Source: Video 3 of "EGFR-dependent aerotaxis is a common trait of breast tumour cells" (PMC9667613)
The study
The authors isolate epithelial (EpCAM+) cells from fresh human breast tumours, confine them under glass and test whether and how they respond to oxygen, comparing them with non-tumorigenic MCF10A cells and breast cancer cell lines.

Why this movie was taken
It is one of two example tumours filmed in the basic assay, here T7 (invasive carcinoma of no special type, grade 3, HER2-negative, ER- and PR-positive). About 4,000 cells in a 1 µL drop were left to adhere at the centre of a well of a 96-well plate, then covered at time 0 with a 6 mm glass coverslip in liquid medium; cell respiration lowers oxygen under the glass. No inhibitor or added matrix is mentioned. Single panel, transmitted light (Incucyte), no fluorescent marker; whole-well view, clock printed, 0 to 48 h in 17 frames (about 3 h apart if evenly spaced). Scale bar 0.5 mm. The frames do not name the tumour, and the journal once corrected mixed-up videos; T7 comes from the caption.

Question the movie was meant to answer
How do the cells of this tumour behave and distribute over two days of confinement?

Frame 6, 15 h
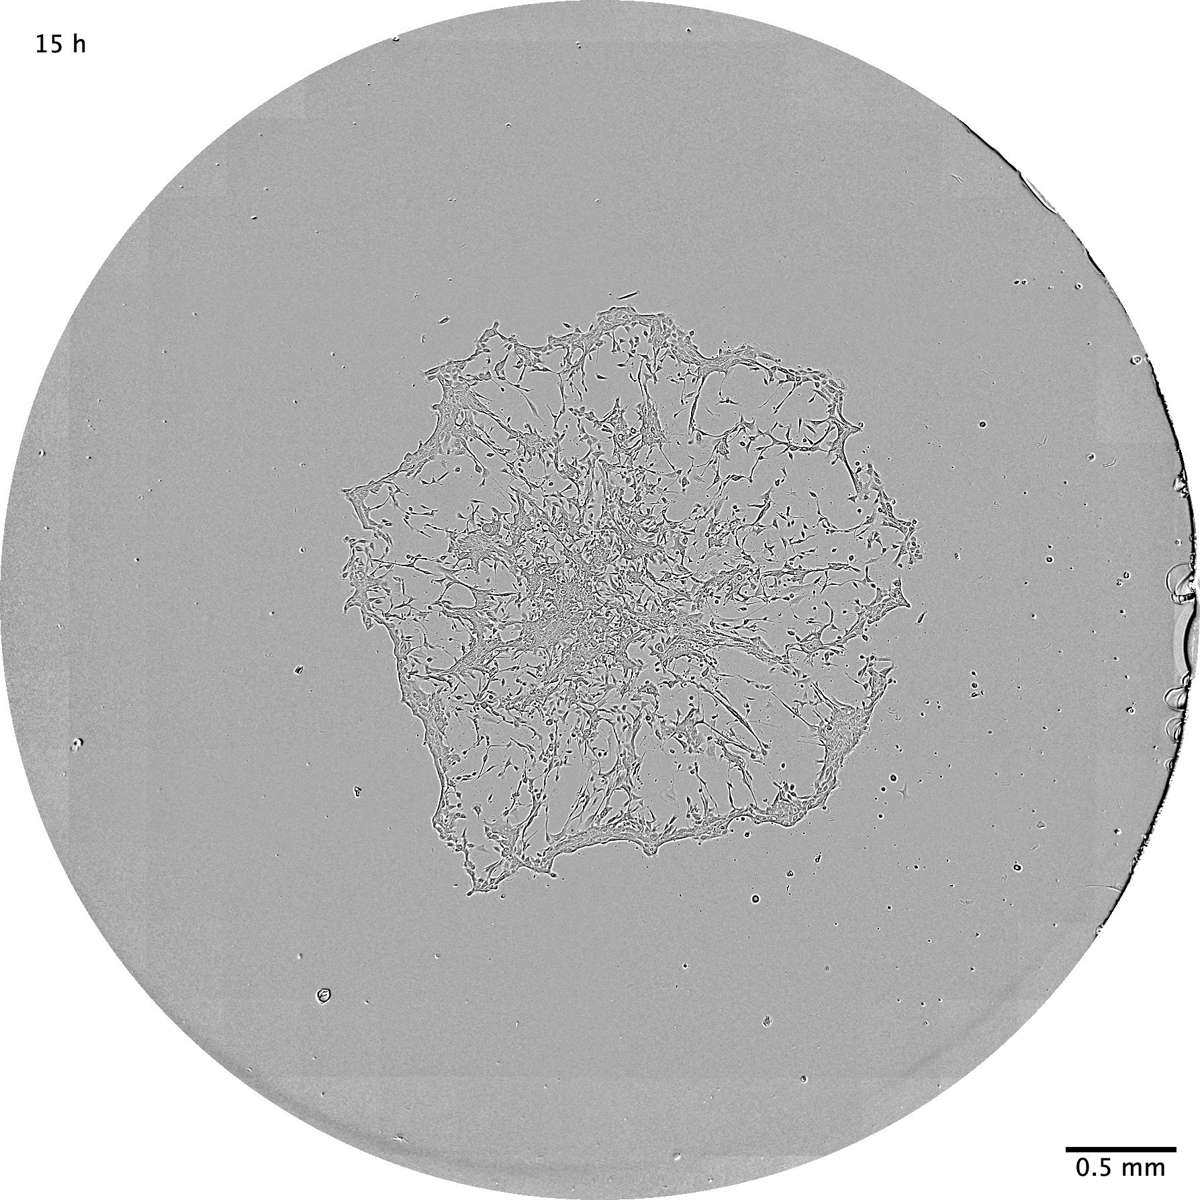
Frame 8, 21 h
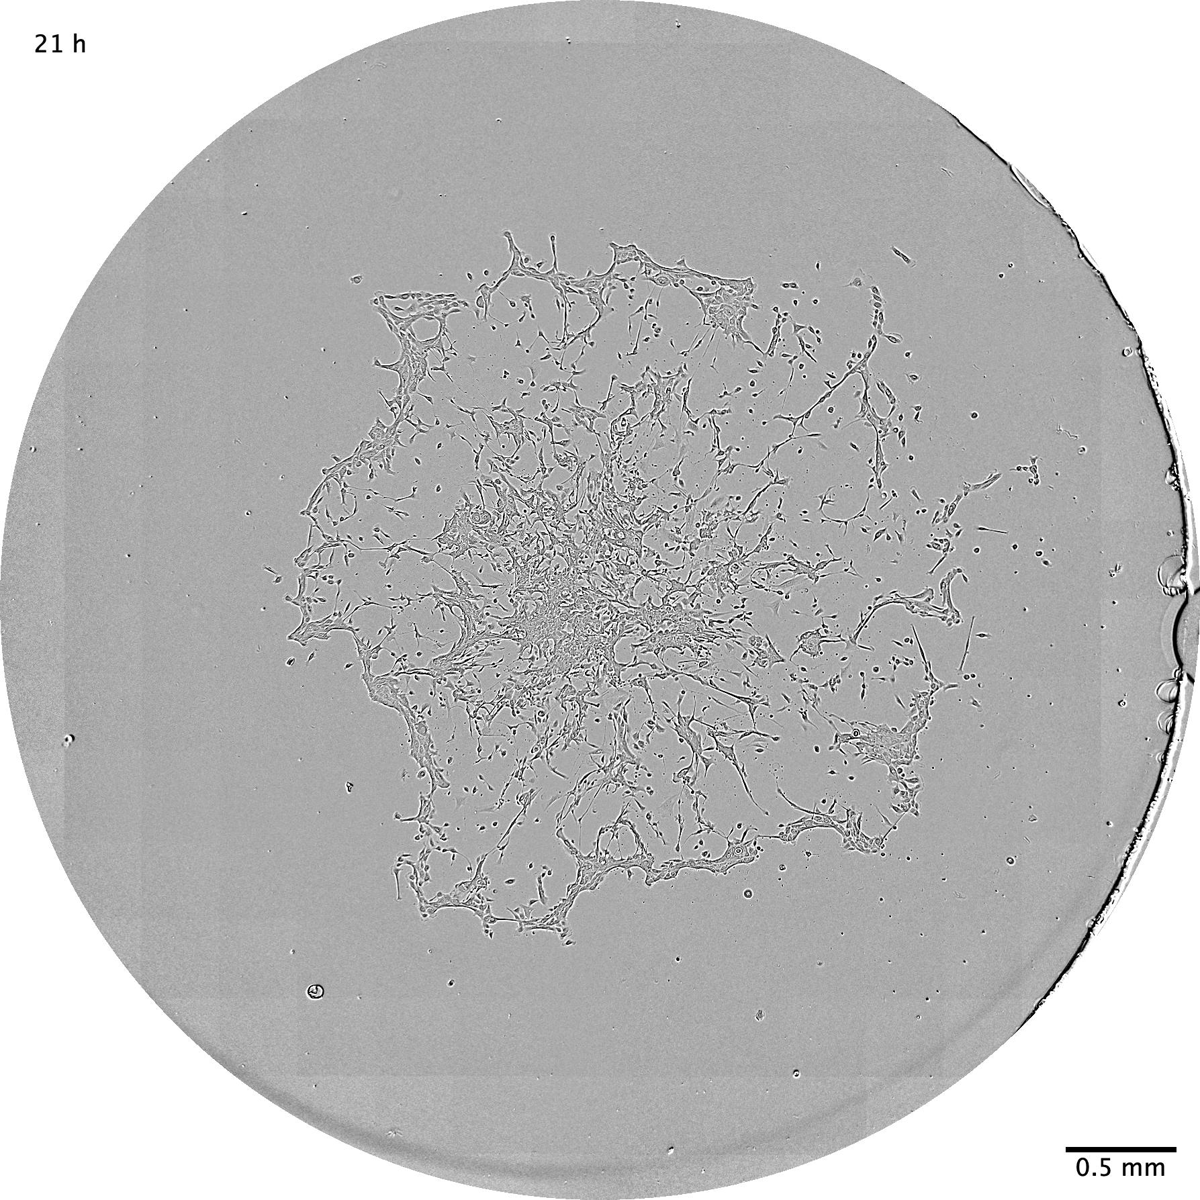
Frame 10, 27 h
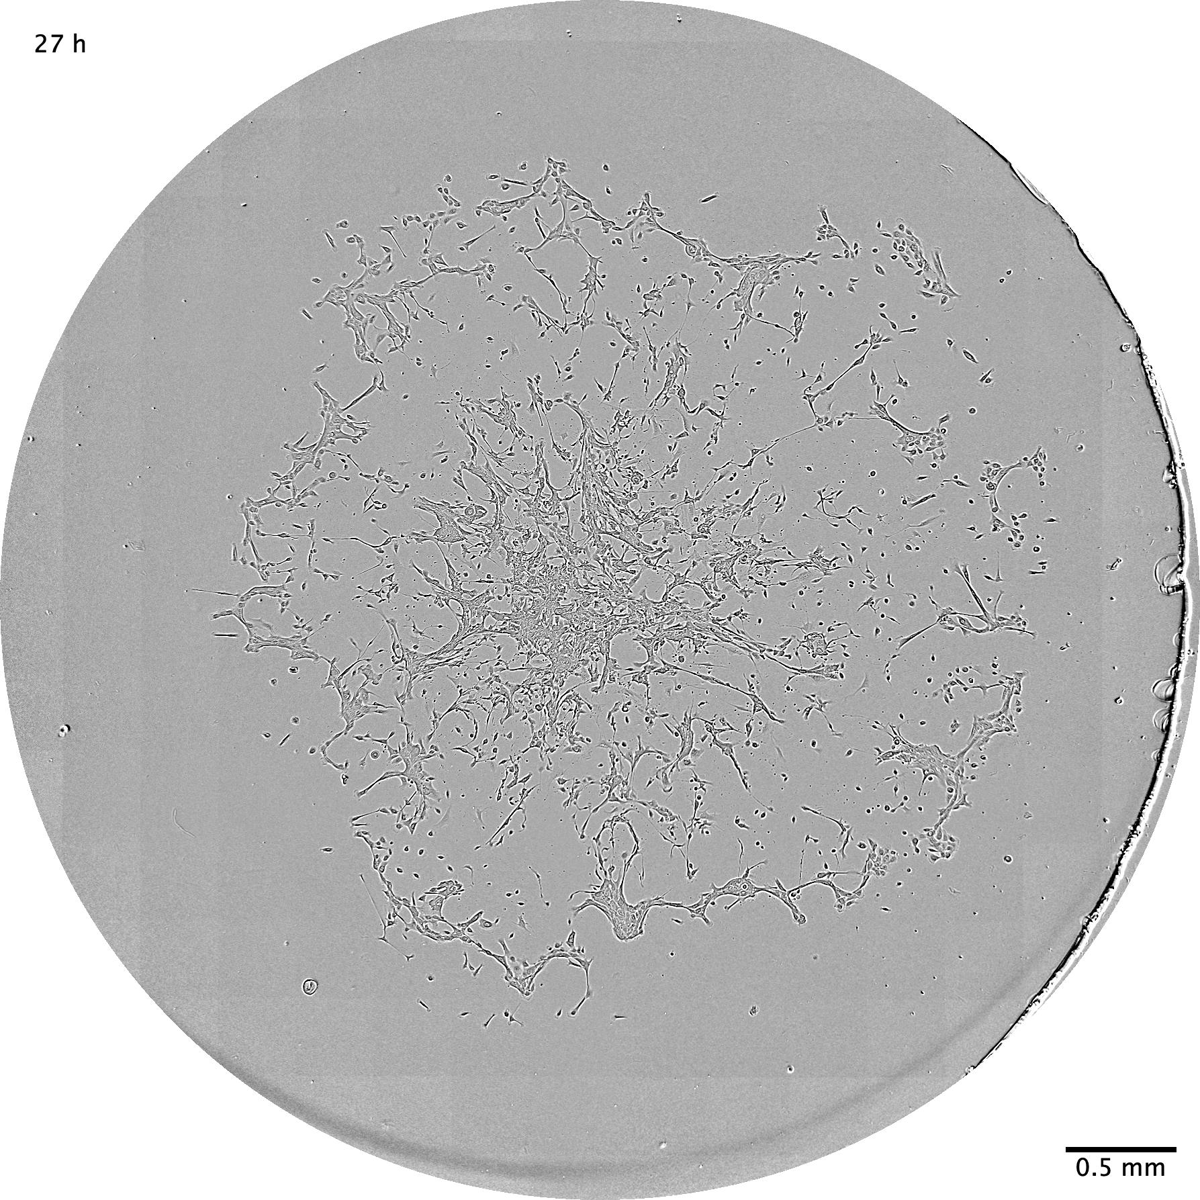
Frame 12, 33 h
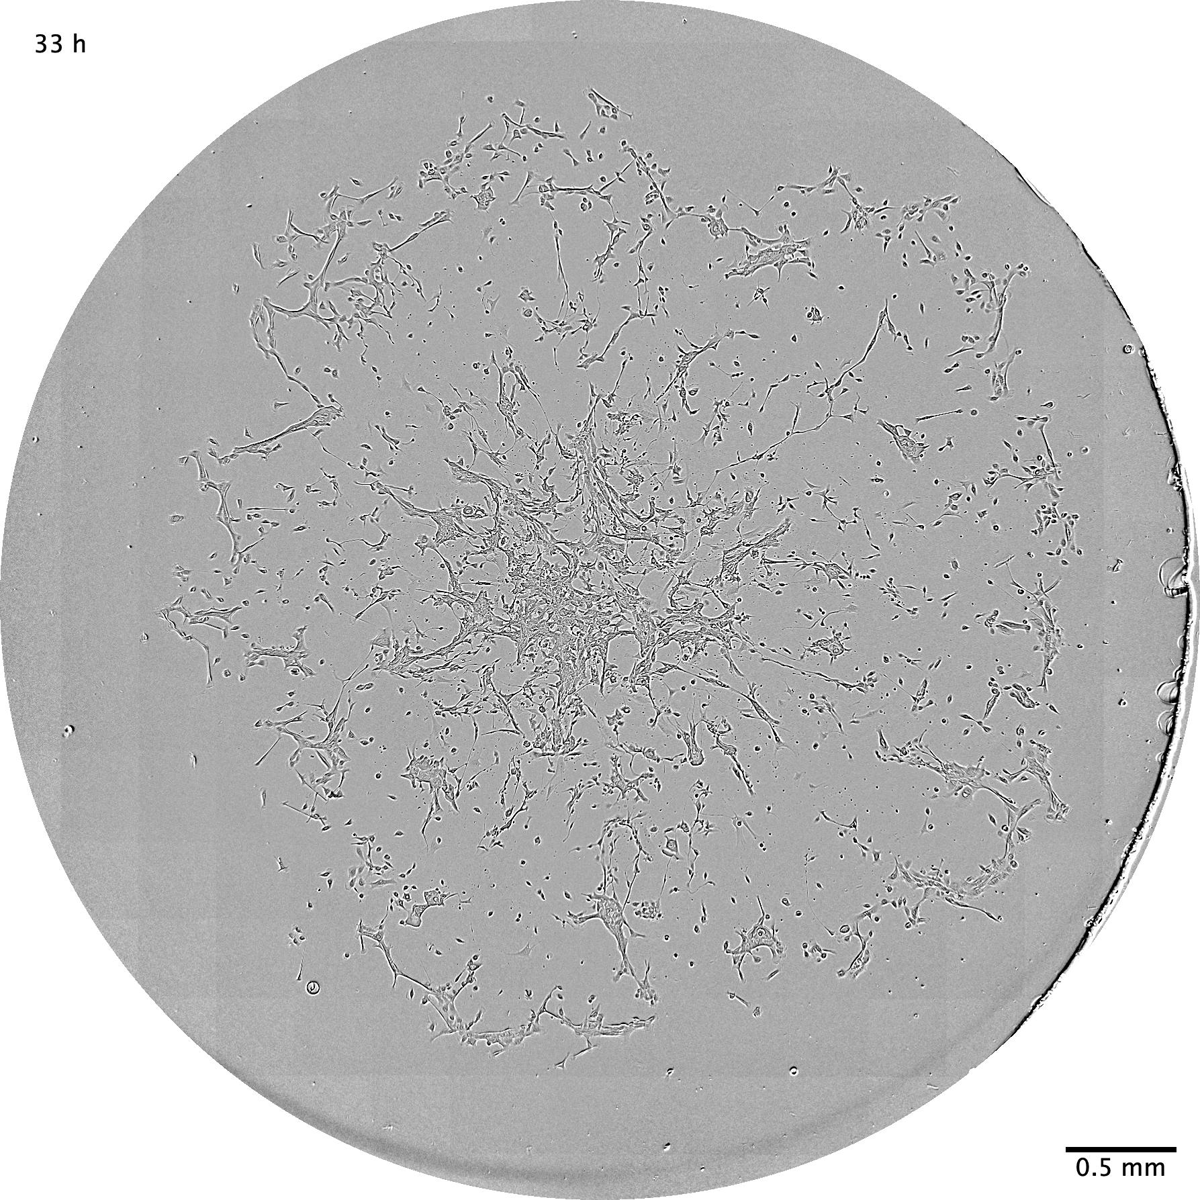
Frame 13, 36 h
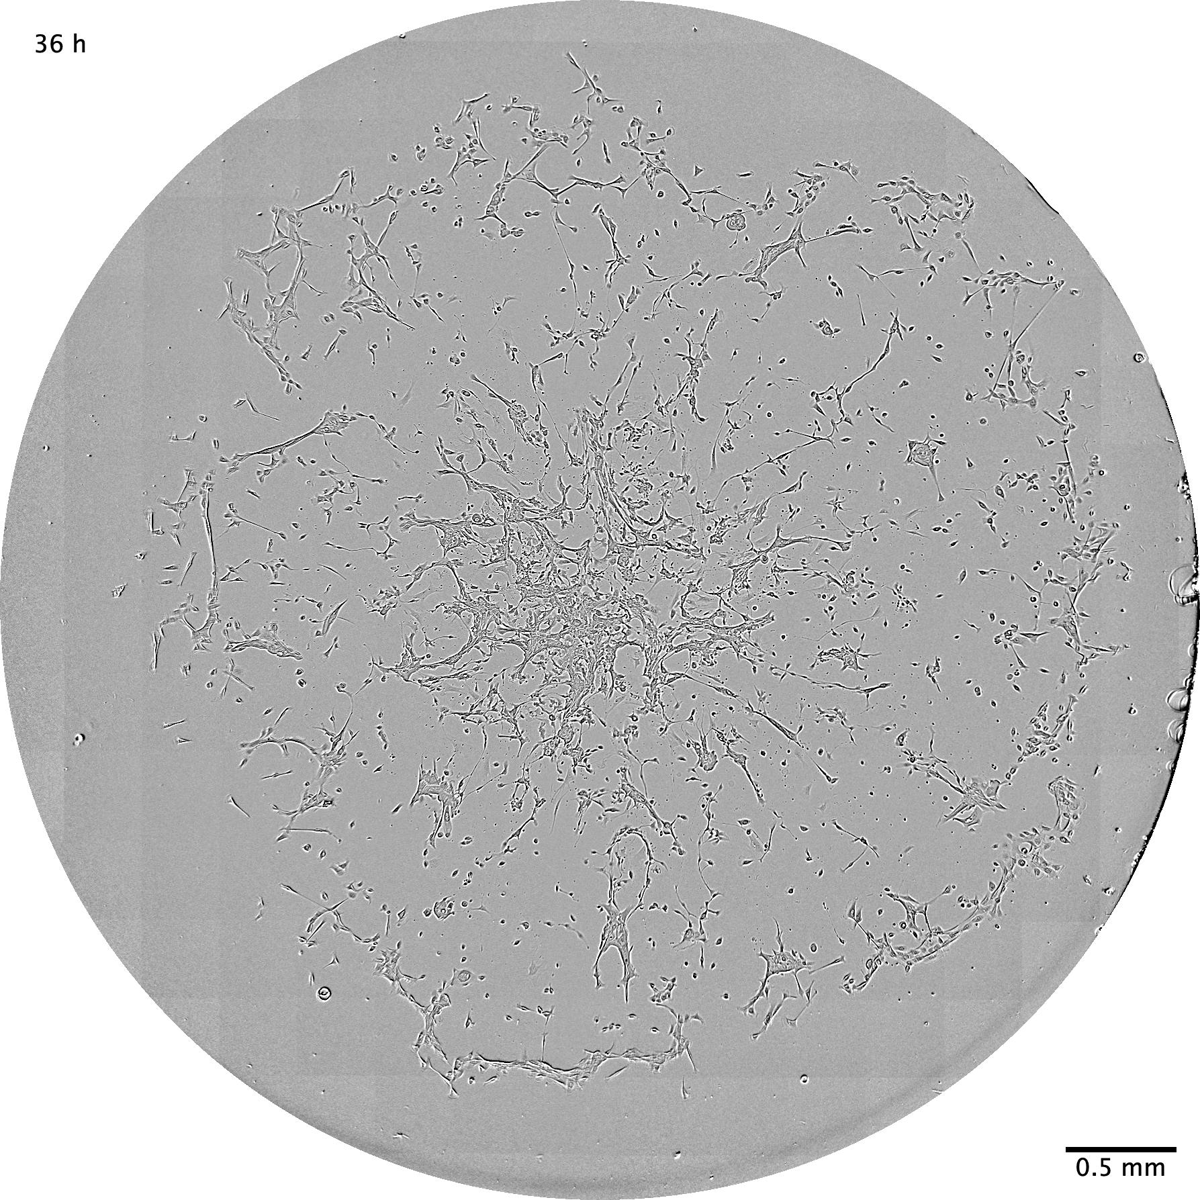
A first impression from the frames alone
Runaway leaders stall until the followers catch up, so the broken front closes up again. Seen: the group that broke away from the ring by 18 h is far ahead at 21 h. It then gains little between 21 and 27 h (its tip barely moves between 21 and 24 h relative to stray cells), while denser followers keep advancing. By 33 h leaders and followers lie in one loose band. Established: a front steered by a self-generated gradient can correct itself, because cells that outrun the consuming population lose the steep part of the gradient. Inference: the same correction could hold this front together after its junctions have failed. Free-space spreading or contact repulsion alone would not obviously make the leaders wait. Alternatives are that the leaders tire, lose traction, or respond to conditions nearer the rim.

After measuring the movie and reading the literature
One runaway tip stalled; no waiting rule shown
In this tumour's spreading ring of cells, one group that shot far ahead stalled or pulled back for some hours while neighbouring stretches kept moving, but a larger lead did not measurably slow the front's next step elsewhere in this movie, so a rule that leaders wait for followers is not shown.

The tests that would decide this could not be run: leading cells cannot be followed across 3 h gaps, oxygen was not measured in this movie, and followers were not removed. What follows is a coarser test on the edge of the front.

Cells of this tumour spread under glass as a ring that breaks up on its right flank from about 18 h. The first reader saw a runaway group wait for its followers and suggested that a self-made oxygen gradient held it back.

One such event is there. After registration on debris, the outermost cells gain about 315 µm between 18 and 21 h and then about 55 µm by 27 h. The sector edge falls back between 21 and 24 h in all three measures, by 47, 16 or 9 px, while neighbouring sectors advance. The size of the fall-back is uncertain, and the tip lies at a sector border, so some of it may be sideways movement. Close views show an island that is compact, stretched, compact and stretched again. At 24 h a single cell holds the lead, so the same leaders cannot be shown to have waited.

If leaders wait, a larger lead should predict a smaller next advance. In 126 sector-steps of this movie it does not (rho 0.03; trimmed slope -0.03, CI -0.20 to 0.06). Of 16 far-ahead sector-times, 1 moved back; these come from only 5 sectors. Their mean step was 26 px against 31, and over two steps 50 against 60, so a small slowing is possible. The simulated control shows the test can miss moderate reversion.

Other movies are mixed. One T5 island holds its lead for about 9 h and then rejoins the ring. Weak reversion appears in T5 and in the MCF10A bulk edge, though debris affects both. Matrix fingers of T6 keep extending by eye.

The best account is that a loose island stretched and then shortened or lost its tip, perhaps on top of random advances. That shape sequence is seen; its cause is untested. The gradient account is not excluded, but tension along the ring would give the same signs. Smoothing of fronts is known in bacteria, where gradients are steeper at bulges and saturated sensing does the work.

The parts of the source paper examined (Figures 1-3, Sup Fig 3a, supplement text) give T7 only as an endpoint and averaged profile. Figures 4-8 and other supplement pages were not opened. This is one local episode of low general interest; 10 min imaging over an oxygen film would decide it.

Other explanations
1. Self-correction by a self-made gradient. For: known in bacteria and models; T5 island rejoins the ring; weak reversion in T5 and in the MCF10A bulk edge. Against: no dependence on lead in T7; T5 leader holds its lead for about 9 h before falling back; no oxygen measured here, the only map among the figures viewed being T6 at 0-10 min. Reversion of front shape would also arise from tension along the ring, so it does not single out oxygen. Likelihood about 0.2.

2. Random advances and change of leading cells, with the extreme at 21 h picked out afterwards. For: T7 steps are uncorrelated (rho 0.02); the 24 h lead is a single cell. Against: only 5 of 126 steps were 5 px or less. Likelihood about 0.25.

3. Rim effect or nearby oxygenated medium. Against: the tip is about 0.5 mm from the visible coverslip edge and cells go on outward later; absolute radius did not predict the next advance (slope -0.02, p 0.53). Likelihood about 0.05.

4. Frame drift. Against: 21 to 24 h shift is only about 3 px and was removed. Likelihood about 0.02. Sideways movement across the sector border is not removed and could explain part of the sector fall-back. Likelihood that it explains most: about 0.03.

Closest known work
Nearest: PMC8903832 (opened at search terms). E. coli fronts in a self-generated nutrient gradient smooth bulges because sensing is saturated at the peaks and valleys catch up. Same: front evens out. Differs: bacteria, imposed undulations, quantified; and it finds the gradient steeper at peaks, opposing smoothing, unlike the reader's premise. Left as new: at most one episode in human tumour cells, without a tested cause.

PMC8563000 (opened at search terms): bacteria drift slower at the front and faster at the back of the group. The rule sought here, not detected in T7.

PMC4794234 (opened at search terms): in simulations, saturated front cells drop back and rear cells catch up; but early leaders tend to stay leaders.

PMC8378850 (opened at search terms): covered Dictyostelium forms an aerotactic ring, bias strongest in the ring. Similar assay; no rejoining breakaways in the passages read.

PMC6208388 (opened at search terms): original MCF10A assay; consumption by migrating cells proposed to perpetuate the gradient; no leader stall in passages read.

PMC6110746 (not opened, abstract only): followers pull on leaders in epithelial sheets; relevant to the retraction account.

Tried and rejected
Early tip measures picked up debris and the rim. Strong negative slopes for T5 and MCF10A in checks (for example MCF10A lead slope -0.60; T5 rho -0.33 against neighbours) were set aside because static debris never advances; visible debris spikes remain in those traces. The trimmed refit still leaves weak negative slopes there, and these are reported as evidence against the negative.

The positive link in T7 between lead and the next bulk advance (slope 0.40, p 0.006 lagged) would fit followers catching up, but was not counted because leading cells later enter the bulk measure themselves.

The fall in spread after about 30 h was not used, as sectors reach the measurement limit near the rim. The ring-like cell followed by eye in the island (about 22, 6, 40 px per 3 h) also pauses at 21-24 h; its identity is only moderately certain, so it is not used as proof for either account, though it fits a true pause of the whole island.

